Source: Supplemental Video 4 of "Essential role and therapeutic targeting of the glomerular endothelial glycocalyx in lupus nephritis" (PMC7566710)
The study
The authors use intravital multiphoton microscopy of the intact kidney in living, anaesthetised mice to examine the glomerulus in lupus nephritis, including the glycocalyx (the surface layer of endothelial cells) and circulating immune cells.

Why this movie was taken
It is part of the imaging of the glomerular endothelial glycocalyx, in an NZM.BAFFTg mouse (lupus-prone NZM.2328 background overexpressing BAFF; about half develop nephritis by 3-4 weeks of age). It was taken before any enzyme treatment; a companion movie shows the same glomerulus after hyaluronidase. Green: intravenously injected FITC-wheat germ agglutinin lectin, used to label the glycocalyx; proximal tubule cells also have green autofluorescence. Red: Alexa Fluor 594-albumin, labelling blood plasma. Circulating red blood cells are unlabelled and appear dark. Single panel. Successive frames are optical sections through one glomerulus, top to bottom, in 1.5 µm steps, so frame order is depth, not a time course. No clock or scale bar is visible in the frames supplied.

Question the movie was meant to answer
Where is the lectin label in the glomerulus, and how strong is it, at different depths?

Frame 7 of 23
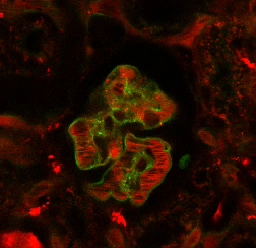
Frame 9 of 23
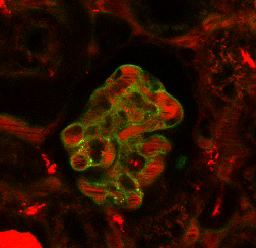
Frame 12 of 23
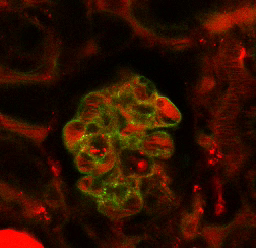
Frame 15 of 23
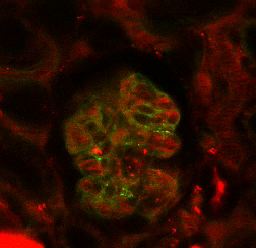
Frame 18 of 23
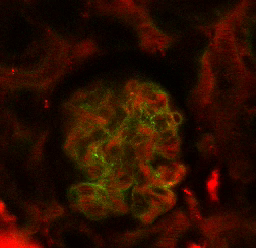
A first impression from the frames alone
A plasma-poor body beside Bowman's space holds bright albumin-channel spots, probably a resident cell storing albumin. Seen: a dark body bordered by lectin gains two or three bright spots (frames 9-11), one larger round spot (frame 12), then several scattered small spots in a faint haze (13-17). It shows no red-cell streaks, and the spots stay within one body over about 10 µm of depth. Known: podocytes can endocytose albumin. Inference: the position at the end of a cleft fits a podocyte with large albumin vesicles, which would mean albumin crosses the filter locally while Bowman's space looks dark. A mesangial cell, a macrophage or a long-arrested leukocyte that took up dye remains possible. The earlier notes found the same body in the companion stack with brighter spots, which argues for a fixed cell.

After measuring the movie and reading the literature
Plasma-free body in kidney filter holds red droplets
In one kidney filter of one lupus-prone mouse, a plasma-free, cell-like body holds bright droplets in the albumin colour, seen again in a later stack of the same filter; they are probably swallowed albumin, but neither the dye's identity nor the type of cell was tested.

Limits first. No pre-dye stack, cell label, time-lapse of this body or healthy control movie exists here, so the content of the droplets and the identity of the cell are untested. The count is one body, in one glomerulus of one mouse, seen in both of its two stacks.

The body itself is real. In frames 8 to 16 a rounded, plasma-poor object sits among the lower-right capillary loops. Its median red is 54-68 against 132 in a neighbouring plasma loop, and its lectin signal falls to 14-17 by frames 11-14. It contains droplets seen only in the albumin channel: a pair in frame 9, a near-round saturated droplet about 8 pixels wide in frame 12, then smaller scattered ones. The main droplet keeps its place over four planes and outshines plasma, so noise or a strand of blood is unlikely. Saturation and compression limit its measured shape and brightness.

The position needs correcting. The upper part lies beneath and inside a perfused loop with a lectin rim, and only in about frames 13-16 does the body approach the cleft. In the companion a thin strand separates the two. A barrier test gave a lower value than for a second dark body (55 v 85), but other dark bodies reached 58-60 and the plasma control was unsatisfactory. The second body also holds red droplets.

In the companion, after hyaluronidase, the droplet is at the same place. Its largest cross-section did not grow (53 v 56 pixels), but it spans more planes, and a large red mass lies at or beside the body. The bright fraction of the region rose from 0.024 to 0.130 while the one plasma loop checked was not brighter. Red puncta also rose throughout the field, so the increase is not specific to this body; elapsed time, re-dosing or settings could cause it, and no enzyme effect is claimed.

Albumin uptake is the likeliest reading (about 70%). A podocyte is only slightly ahead of a mesangial cell, since injected labelled albumin reaches mesangial cells in mice; a trapped leukocyte also fits, because the authors describe albumin uptake by circulating inflammatory cells. Local passage of albumin through the filter therefore does not follow.

The text passages, Figures 3, 4, 5 and 7, Supplementary Figure 5 and legends I examined do not report the droplets. Podocyte albumin uptake in living animals is already known. At most this adds one unlabelled example in a lupus-prone mouse.

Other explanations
1. Mesangial cell or mesangial-region phagocyte (about 35% if it is uptake). For: loop and lectin rim around it in frames 7-12; injected FITC-BSA is reported to reach mesangial cells in mice. Against: approach to the cleft deeper. Untested by any label.
2. Arrested leukocyte or macrophage (about 20% if it is uptake). For: the source says circulating inflammatory cells take up albumin (Video 2 legend); the similar left body. Against: same place in both stacks, though an arrested cell could stay. Untested.
3. Autofluorescent or pre-existing pigment, or debris (about 15%). For: no pre-dye image; largest droplet cross-section unchanged. Against: green only 7-35 at most spots; more red in the region later.
4. Trapped plasma or a small lumen (about 7%). Against: brighter than the plasma loop, no red-cell streaks, discrete over planes. Continuity with a lumen was judged by eye only.
5. Display, saturation or compression artefact (about 3% for presence). These do distort size, shape and haze.
6. Hyaluronidase effect: cannot be separated from time, re-dosing or settings; not claimed.
7. A small (5%) remainder for explanations not considered.

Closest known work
Nearest OPENED: PMC6392300 (in part). It states that podocytes take up albumin in vitro and in vivo, and that podocyte transcytosis was confirmed by intravital multiphoton imaging in rats. Same: albumin handling by podocytes in living animals. Differs: FcRn knockout mice, fixed tissue, identified cells. Left as new: one unidentified body with large red droplets in a lupus-prone mouse.
PMC8866310 (opened in part): cites dye-labelled albumin vesicles in podocytes of puromycin nephrotic rats. Differs: other disease, other species.
PMC8825785 (opened in part): injected FITC-BSA ends up in mesangial cells of mice; this would make the rival equally ordinary.
PMC8548465 (opened in part) and PMC8988037 (opened in part): intravital reviews; retrieved passages do not report this.
PMC4769192 (Schiessl, JASN 2016): the closest by title (angiotensin II-induced transcytosis of albumin by podocytes), NOT opened; known only through checks.
PMC8708520, PMC4600376: listings only.

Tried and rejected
Barrier path from body to Bowman's space: the green-only version leaks through plasma lumens (plasma control barrier equals its local value); the first main red-plus-green run had a bad seed (all non-plasma 3D targets 107). After repair the left body is higher (85), but upper dark bodies reach 58-60 and the plasma control was sampled at its dark edge (37-49), so the test failed its control in part and is only weak evidence.
Automatic registration of the stacks: correlations 0.33-0.61, with best planes offset by up to 3, so the body was matched by eye on landmarks.
Reslices: too coarse and jittery to decide the cell side.
Brightness comparison of droplets between stacks: rejected because of saturation.
'The droplet grew': rejected, maximum area 56 v 53 px; only its depth extent and nearby red increased.
Uptake specific to this body: rejected, puncta rose across the field.
Hyaluronidase as cause: untestable.

